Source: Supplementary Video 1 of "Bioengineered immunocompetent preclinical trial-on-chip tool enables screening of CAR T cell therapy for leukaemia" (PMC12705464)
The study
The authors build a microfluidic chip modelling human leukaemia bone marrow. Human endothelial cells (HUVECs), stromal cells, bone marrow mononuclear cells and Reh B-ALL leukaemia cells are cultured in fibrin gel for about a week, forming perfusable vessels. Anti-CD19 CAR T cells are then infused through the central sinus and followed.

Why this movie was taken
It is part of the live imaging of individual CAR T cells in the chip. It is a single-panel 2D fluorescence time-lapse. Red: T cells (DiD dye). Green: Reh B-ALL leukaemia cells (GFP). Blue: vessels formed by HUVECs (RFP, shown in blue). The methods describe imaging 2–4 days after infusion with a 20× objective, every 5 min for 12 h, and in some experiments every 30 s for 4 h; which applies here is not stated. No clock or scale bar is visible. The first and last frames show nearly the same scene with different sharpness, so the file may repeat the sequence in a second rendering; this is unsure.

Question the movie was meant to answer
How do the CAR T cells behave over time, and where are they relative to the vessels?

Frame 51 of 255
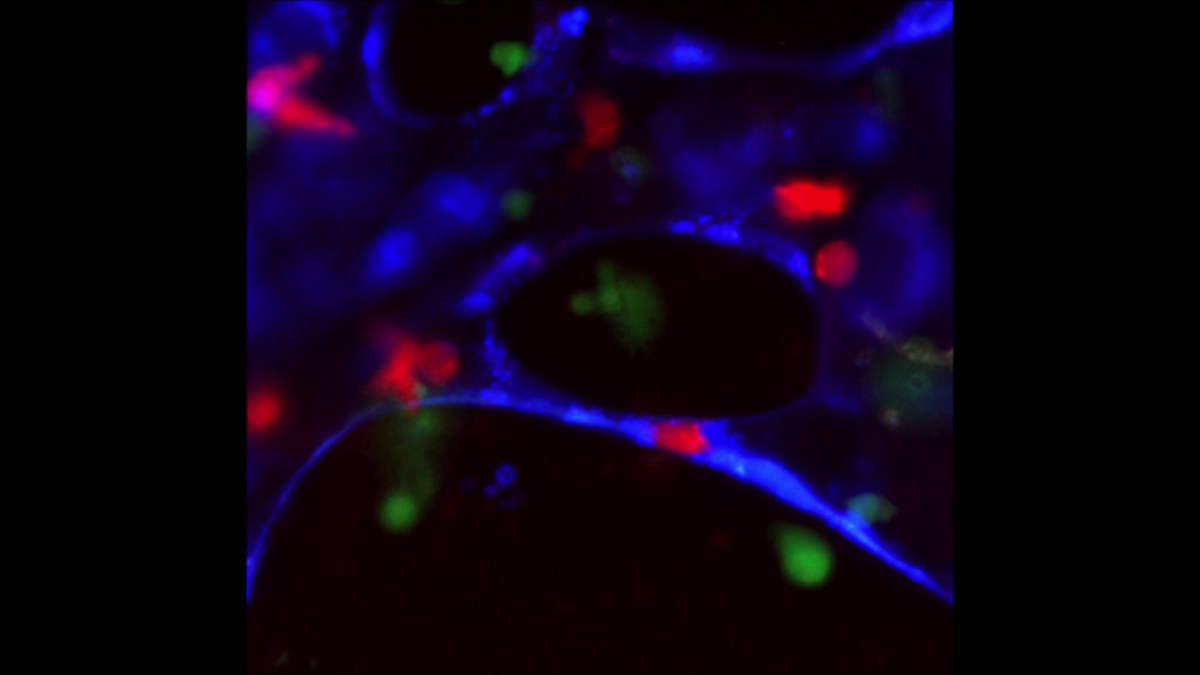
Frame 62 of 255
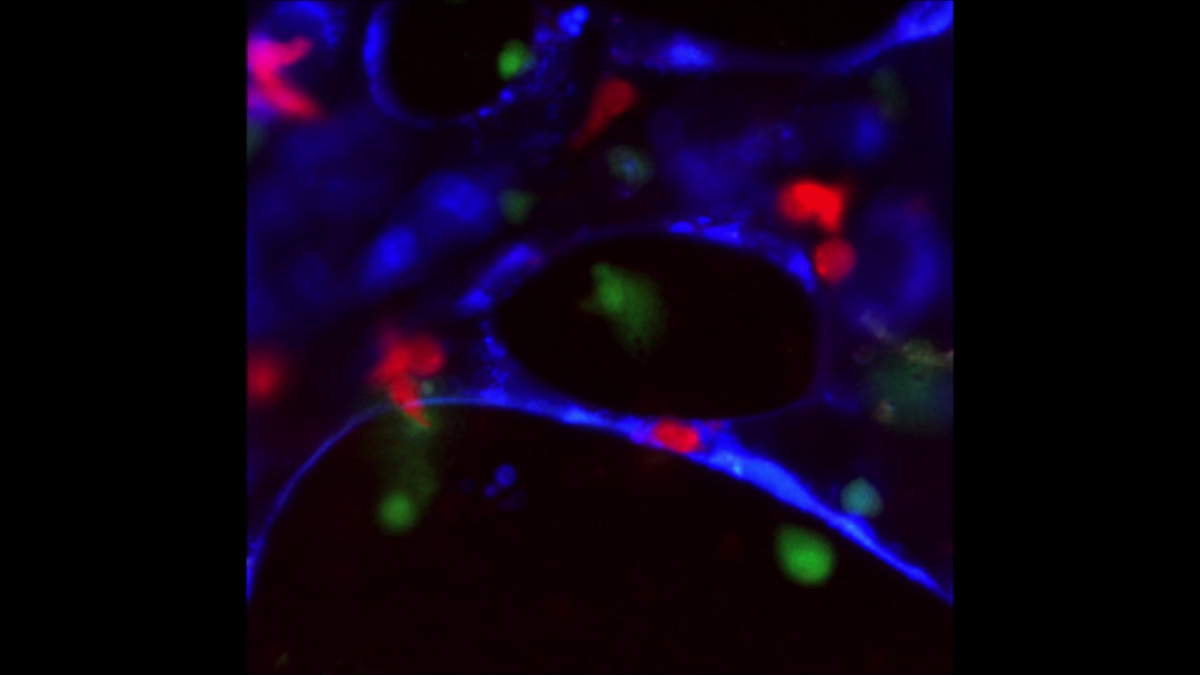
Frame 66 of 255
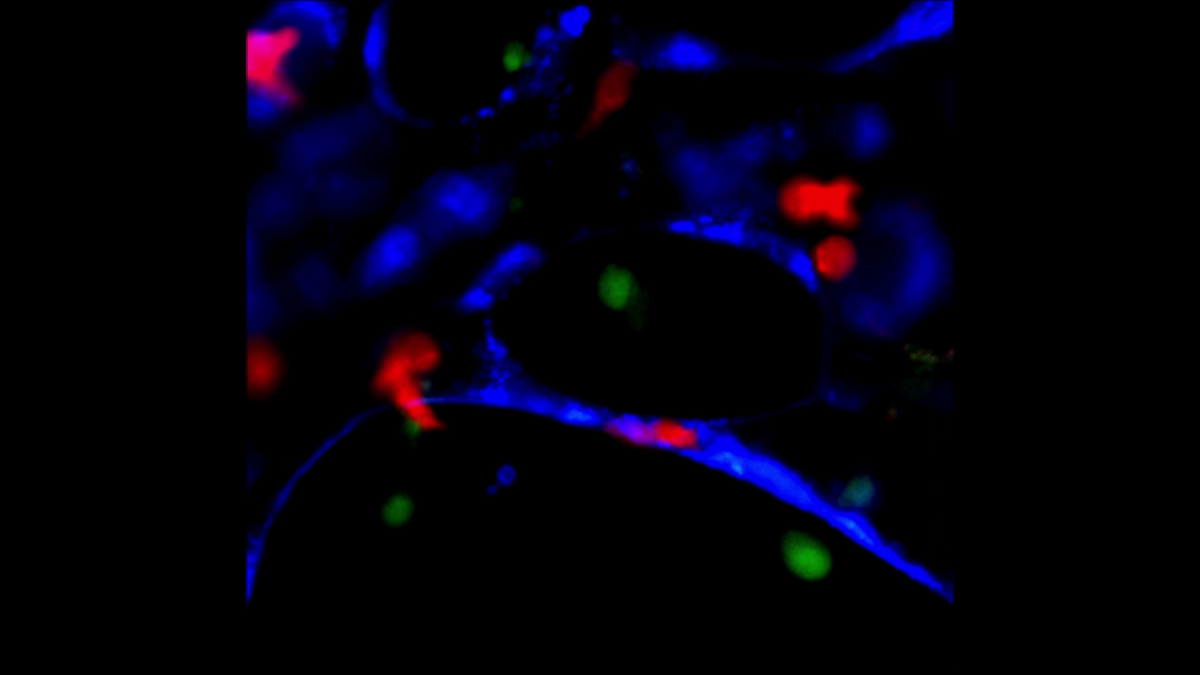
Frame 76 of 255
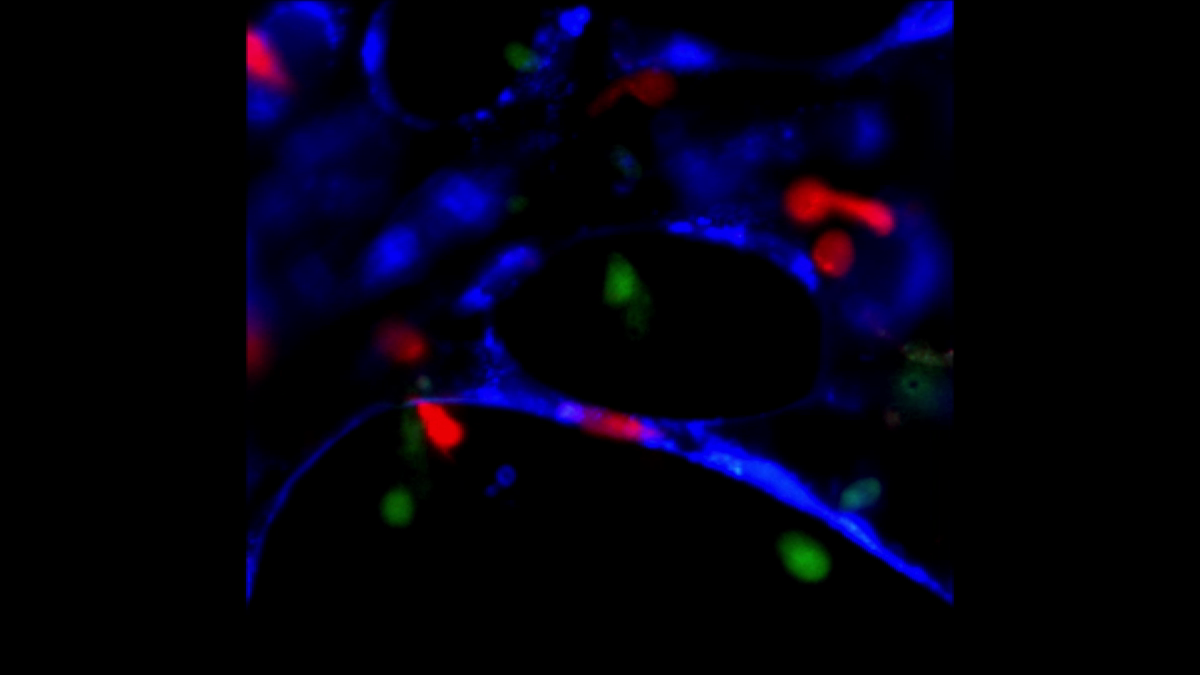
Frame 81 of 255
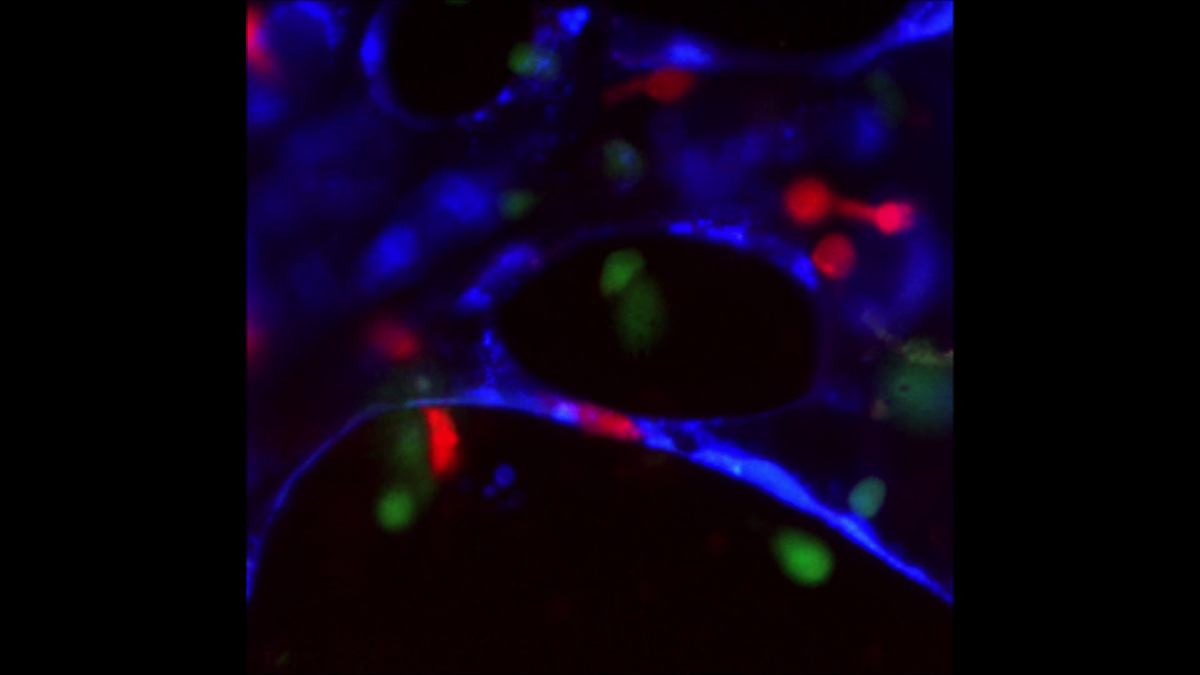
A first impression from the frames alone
One CAR T cell apparently enters a vessel from the matrix, crawls inside, and leaves at a different site. Seen: a DiD-positive tip crosses the endothelial line (62-66), the body follows (72-81), the cell crawls inside the lumen outline (86-115), spreads on the shared wall (121-129), and passes into the interstitial strip (136-196). RFP looks continuous behind it. Known: leukocytes can reverse transmigrate, mostly described for neutrophils and some lymphocytes. Inference: a therapeutic T cell may use the vessel lumen as a short cut between two matrix regions, so extravasation in this chip need not be one-way. One plane cannot exclude passage above or below the wall.

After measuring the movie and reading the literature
Infused T cell exits vessel, then goes back
In a leukaemia chip, one therapeutic T cell squeezes out of a vessel into the surrounding gel, crawls, and pushes back into the vessel network about 40 micrometres away; the published figure stops before the return, and the first reader had probably swapped inside and outside.

Lumenal re-entry could not be tested: this movie is one wide-field plane with no lumen tracer. What is seen is a single event, in 1 of 4 T cells measured near the large dark region.

The movement is real. After drift correction, the cell's share inside the dark region rises from 0.28 at frame 71 to 1.00 at 86-106, falls to 0.02 by 156 and is zero by 181. From frame 71 it is a separate object with small steps. Before that, at 46-66, it is merged with a neighbour, so which of those two cells entered rests on size and brightness.

Which side is the vessel? The first reader took the dark area for a lumen. Out-of-focus endothelium fills the surrounding region and is nearly absent from the dark areas, which are smooth convex islands in a continuous blue mesh. In wide-field images a lumen should carry haze from its roof and floor, while gel stays dark (established knowledge). The authors agree: they label the first crossing 'Inside to Outside' and treat dark as outside in the next panel too. Cell movement gives only mixed support: one leukaemia cell in the dark area stays within 2 um, but another moves 6 um, and the one in the oval area changes shape.

So the likeliest sequence is exit at frames 61-81, crawling in gel, and return at 111-181 about 40 um away. At the return, endothelial signal halves as the cell occupies the wall and recovers afterwards, and a dark pore travels with the cell, as with another T cell in that strip. Overlap above or below should not do this (inference). At the first crossing a rim gap is present throughout, and the dip there coincides with display rescaling, so that crossing has no in-plane test.

The strip is about one cell wide. It may be a vessel branch, a solid endothelial cord or border a perivascular space. Cause and frequency are untested, and the frame interval is unsettled.

The paper shows and names the exit, but its panels stop near frame 86; I found no mention of the return in the passages read. No other movie shows the round trip; Video 2 shows gel-to-vessel movement, blurred at the crossing. Two-way crossing of blood endothelium by T cells is known from culture; what is left as new is one imaged CAR T cell making both crossings in sequence. The practical point is modest: a first crossing in this chip should not be counted as lasting infiltration without following the cell. A z-stack series with lumenal dextran would decide it.

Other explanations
1. First reader's polarity (dark = lumen; enters, then leaves). For: sharp rim, dark interior; the 6 um drift and shape change of leukaemia cells in dark areas. Against: haze and convexity, authors' labels. About 10%.
2. Return only to a perivascular space or into a solid endothelial cord. For: strip about one cell wide; the paper calls the Video 2 event infiltration of the perivascular area. Against: the cell displaces endothelial signal and follows the path of another T cell. Included in the gap between 70% and 55%, about 15%.
3. Passage above or below the wall. At the return: disfavoured by displaced and recovering signal. At the first crossing: not excluded by measurement; the cell is sharp. About 15%.
4. Two cells mistaken for one. Possible only at f46-66, where two T cells merge; after f71 the track is separate. Would not alter the later round from gel to strip. About 5%.

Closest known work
Nearest opened: PMC5431648 (passages): T cells crossed a blood endothelial line equally in both directions in culture. Same: crossing towards the lumen side by T cells. Differs: population counts, no single cell making both crossings, no CAR T, no vessel network. What is left as new: one imaged CAR T cell doing exit and return in sequence.
PMC12705464 (source, passages and figures): the exit only, plus a gel-to-vessel movement by another cell.
PMC5810271 (passages): suggests prolonged subendothelial crawling may raise reverse transmigration, citing neutrophil work.
PMC8347346 (keywords) and PMC9715433 (keywords): T cell exit on chip and in HEVs; no match for reverse or intravasation terms.
Not opened, search result only: PMC4504024 (neutrophil reverse migration in mouse venules), PMC7753044 (neutrophils return to blood in brain), PMC8331046 (breast cancer cells enter and leave HUVEC networks).

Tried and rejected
Splice or repeat: only the opening frames are out of order. Display scaling: changes brightness and does affect the rim minimum in rescaled frames, so the first-crossing dip was discarded. Drift: corrected. Projection: disfavoured at the return only. First reader's claim that RFP stays continuous: not upheld at the return; at the first crossing a gap exists throughout. Immobility of leukaemia cells as proof of gel: mixed result, demoted to weak support. Absolute speed: not given, as 30 s, 1 min or 5 min per image cannot be settled. Ten keyword searches of open papers cannot prove absence.

